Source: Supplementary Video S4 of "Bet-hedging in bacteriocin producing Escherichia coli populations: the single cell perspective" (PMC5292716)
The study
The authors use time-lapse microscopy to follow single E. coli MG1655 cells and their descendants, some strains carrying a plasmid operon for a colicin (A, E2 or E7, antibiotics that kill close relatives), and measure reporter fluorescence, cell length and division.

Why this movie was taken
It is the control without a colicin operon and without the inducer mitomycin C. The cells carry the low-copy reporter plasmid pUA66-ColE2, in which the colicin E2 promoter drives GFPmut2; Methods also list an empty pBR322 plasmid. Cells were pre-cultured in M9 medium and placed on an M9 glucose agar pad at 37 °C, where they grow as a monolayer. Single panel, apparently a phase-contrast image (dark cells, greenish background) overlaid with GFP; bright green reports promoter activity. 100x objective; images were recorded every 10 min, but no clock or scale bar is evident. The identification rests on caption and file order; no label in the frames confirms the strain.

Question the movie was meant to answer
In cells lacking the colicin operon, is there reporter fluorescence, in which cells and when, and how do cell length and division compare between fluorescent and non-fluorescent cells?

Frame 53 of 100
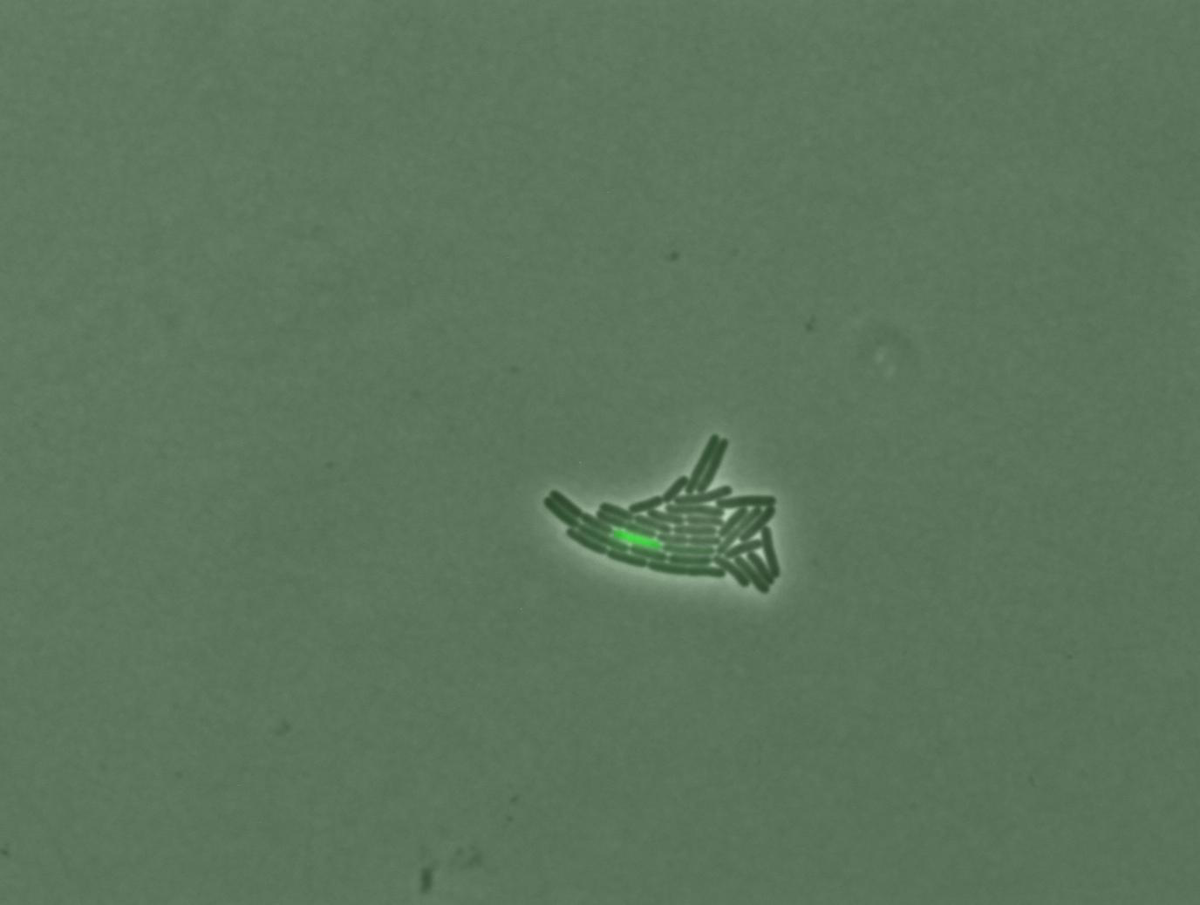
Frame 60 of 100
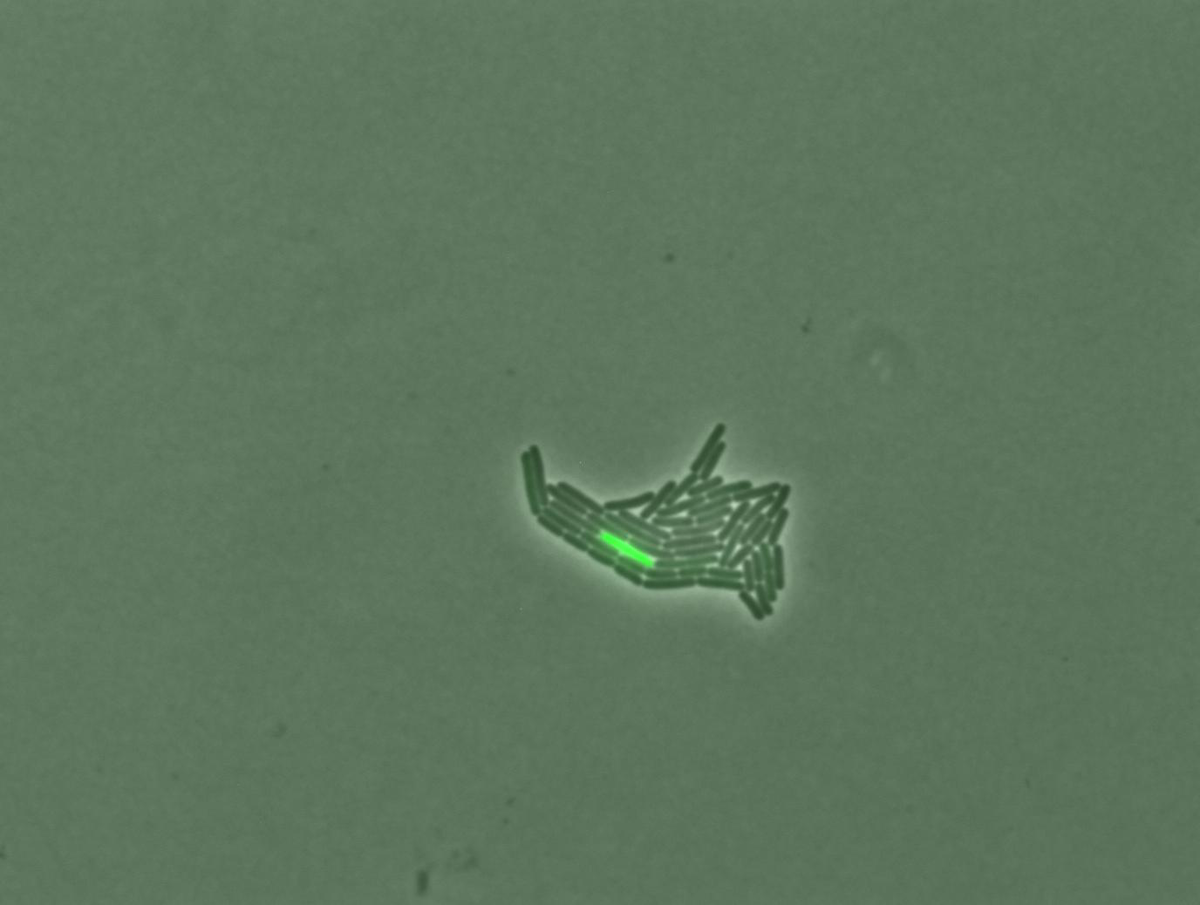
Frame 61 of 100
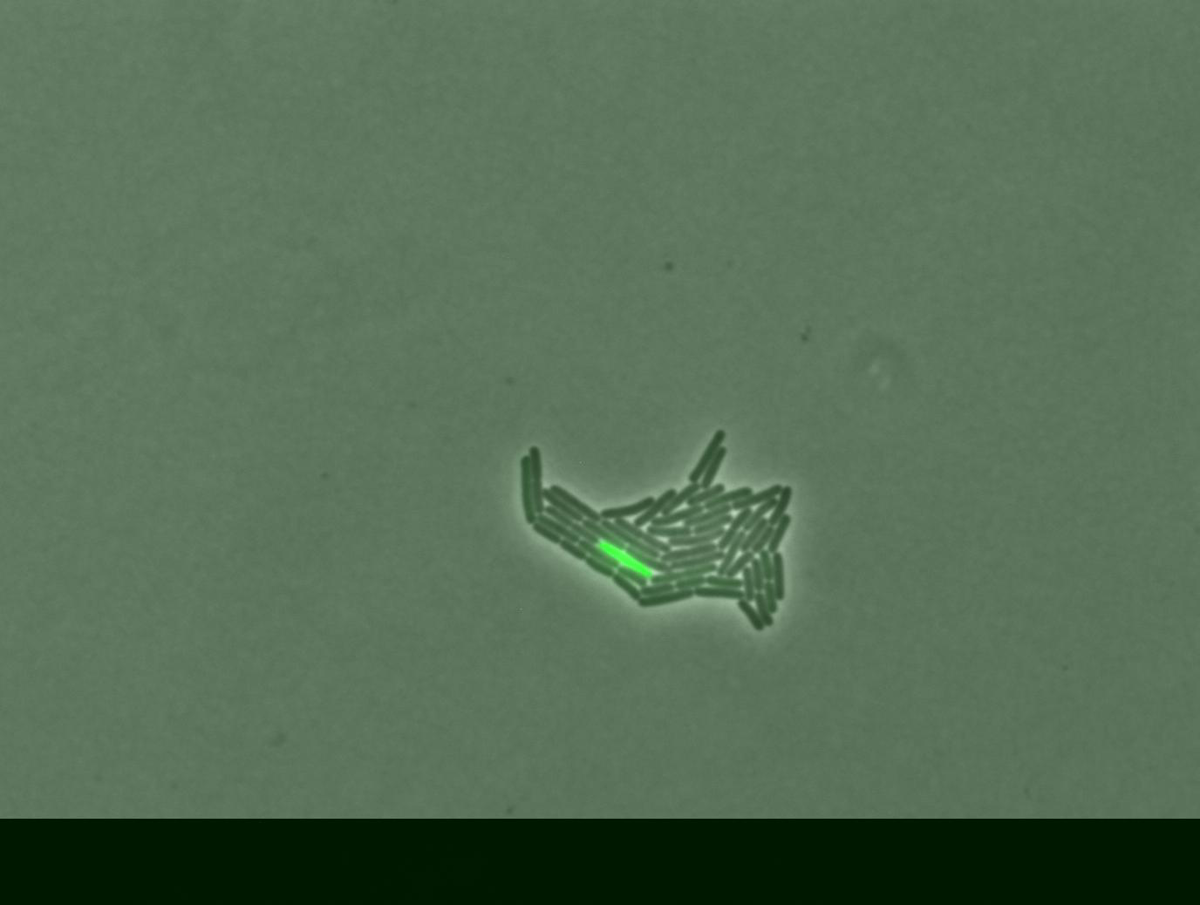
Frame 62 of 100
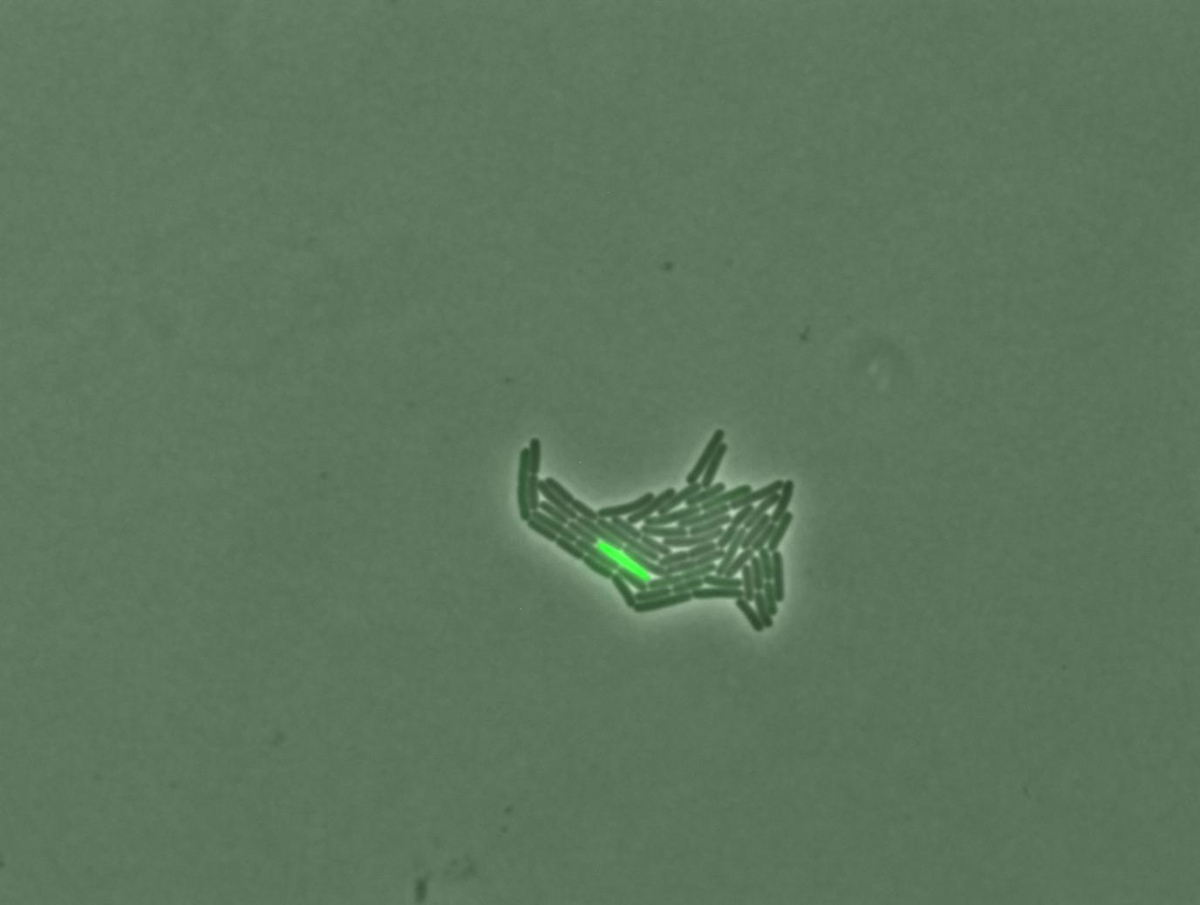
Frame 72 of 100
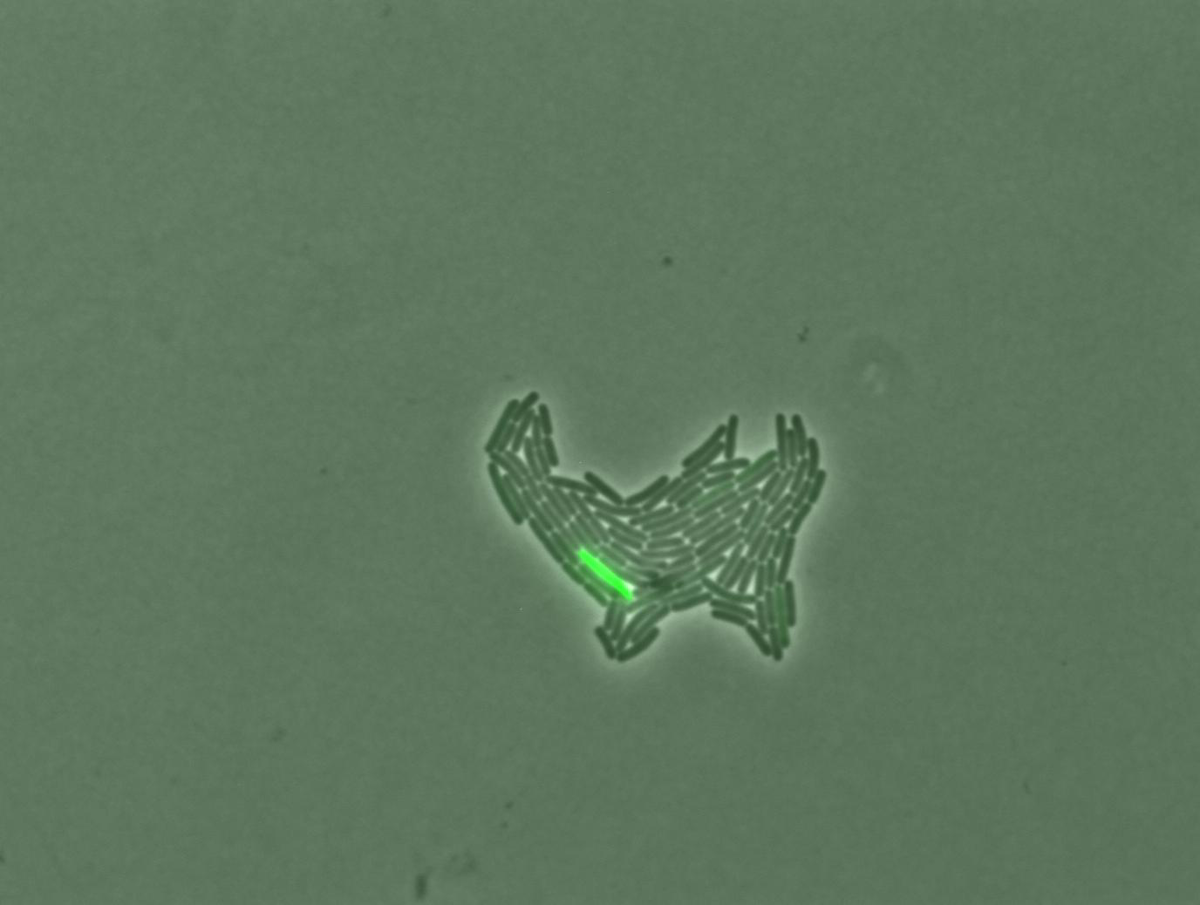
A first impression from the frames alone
A strongly reporting cell slows, partly recovers elongation, never resolvably divides and never lyses, all without a colicin operon. Seen: the cell brightens within a generation of its birth, then lengthens slowly (about 15% over frames 62-72) and later faster, reaching three to four typical neighbour lengths while staying intact for about 9 h. Known: SulA blocks FtsZ but normally leaves elongation running, so a simple SOS division block does not predict slow growth. Inference: the slowdown and partial recovery could reflect chromosome damage followed by repair, expression burden, or a rise in reporter plasmid copy number that brightens and burdens the cell without SOS. Because no colicin or lysis protein is present, part of the long-cell, slow-growth phenotype of producer strains may come from the host or the reporter. This is one cell, with saturated GFP and blurred poles.

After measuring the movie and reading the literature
One colicin-free glowing cell grows slowly, becoming long
In the one control colony that cannot make the antibiotic, the only cell (1 of 1) that switched its reporter on strongly lengthened at about a quarter to two fifths of its neighbours' rate and became a filament without bursting, while a second, weaker reporter cell grew fast and separated into two.

What is missing comes first: this is one strongly bright cell in one colicin-free movie, with no septum stain, no DNA-damage marker and no promoterless reporter. Cause is untested.

What is seen is clear enough. GFP rises abruptly at frames 48-51 in a single cell lying in a regular row and saturates the display from frame 55. After frame 62, four thresholds agree on its lengthening: 0.014-0.016 per frame to frame 72, then about 0.020. The colony grew at about 0.05 per frame throughout, and optical flow around the cell gave a median near 0.05, with scatter between frames. The cell thus grew at about a quarter, then two fifths, of its surroundings. It ended 3.5-3.9 neighbour lengths long, neighbours judged by eye, and did not lyse. 'Partial recovery' is a generous description.

Several measurements went against the first reading. From frame 78 the phase image steps from pale to dark near midcell and stays there as the object grows. It first appeared at the end beside second-layer cells, so lifting or overlap is likely, but a hidden septum is possible. The 9 h is unsafe: Methods state 10 min per frame, yet this colony doubles every 10-14 frames and four other movies every 3; the span could be about 2 h. And the weaker reporter cell was not slow: its outline grew about 0.06 per frame and resolved into two at frames 99-100. Slow growth is therefore 1 of 2 measured reporter cells.

The likeliest account is a spontaneous high-SOS cell. The colicin promoter is LexA-controlled, and high-SOS cells with DNA breaks are known to divide little and elongate slowly (PMC9136515), so slow growth is not evidence against SOS. That study saw the strong division delay only with engineered breaks. Plasmid multimers or copy number remain possible.

For the source paper this is a counterexample, not a refutation. It says elongation was not observed without colicin and infers that colicin expression enhances DNA damage. Fig. 2 (n = 20) shows fluorescent control cells no longer than about 5.6 um, Fig. 3 little difference in doubling, and Fig. S5 only a one-time-point flash in about a dozen cells. The filament in the control movie is not mentioned in what I read.

What is left as new is one colicin-free, strongly reporting filament in that control. The decisive test is many spontaneous bright cells in wild type, lexA3, sulA and promoterless-plasmid strains, with unsaturated GFP and a membrane stain.

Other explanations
1. Reporter plasmid copy-number rise or multimers, or GFP burden (about 20%). For: no promoterless-plasmid control; PMC2994835 suggests multimers of a natural cka-gfp plasmid could cause filaments without SOS. Against: Table S3 lists an SC101-type reporter, described as low-copy; burden alone does not readily explain failed division (inference).
2. Physical or optical cause: crowding, tilt or overlap (about 5% for the slow growth; much likelier for the phase step). For: second-layer cells at its distal end from about frame 66 and half of it turning phase-dark. Against: hiding even half the neighbour rate over frames 62-72 needs roughly 30 degrees of tilt, several cell widths (inference); slowness persists to frame 100; the surrounding ring expands at about the colony rate, with scatter.
3. Growth defect first, GFP accumulating through reduced dilution (about 15%). For: a slow cell concentrates GFP, and I could not establish that growth was normal before brightening. Against: the rise at frames 48-55 looks too abrupt for dilution alone (inference).
4. Two end-to-end daughters after about frame 78 (about 25%, compatible with 1-3 and with the main account). For: the step stays near midcell as the object grows. Against: no waist or sharp phase peak; the step entered from one end. Each part would be about 65 px, still nearly twice neighbours.
5. Saturation bloom: rejected as the cause after frame 62 (four thresholds agree); it does confound 47-62.
6. Mislabelled or colicin-bearing strain (few %): identity rests on file order and caption; the different growth per frame from the other movies is unexplained.

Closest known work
Nearest: PMC9136515 (opened, passages): high-SOS E. coli lineages with replication-dependent breaks divide rarely or not at all and elongate slowly; spontaneous high-SOS cells also reported. Same: bright SOS-type reporter, filament, slow elongation. Differs: engineered breaks, PsulA reporter, mother machine; strong division delay only with engineered breaks. What is left as new here: one spontaneous example with a colicin-promoter plasmid reporter, in a control said to lack elongation.
PMC2994835 (opened, passages): LexA-regulated colicin, recA and lexA reporters are heterogeneous without added damage; filaments also without lexA-gfp, plasmid multimers suggested. No growth-rate tracking in the passages read.
PMC4353708 (opened, passages): single-cell colicin E2 time-lapse, but the strain keeps the colicin plasmid.
PMC3809393 (abstract only): spontaneous double-strand breaks quantified with GamGFP.
PMC5292716 (source, opened).

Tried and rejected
Saturation as the cause of apparent lengthening after frame 62: rejected by threshold agreement. Local crowding or starvation: not supported, because the ring expands at about the colony rate, though frame pairs scatter. Frame 61 (black band, shift) as the cause of the slow phase: lengths are continuous across 60-62. Full recovery: rejected, below half the neighbour rate at the end. A clean 'never divides': not upheld because of the midcell phase step. 9 h: not upheld because the frame interval is inconsistent with growth in four other movies. Slow growth as a rule for reporter cells: not upheld (1 of 2 measured). Not done: tracking of individual neighbours, measured neighbour lengths, bright-cell growth in producer movies, S6 and S7. Searches did not return the classic mother-machine filamentation paper, so no claim is made from it.

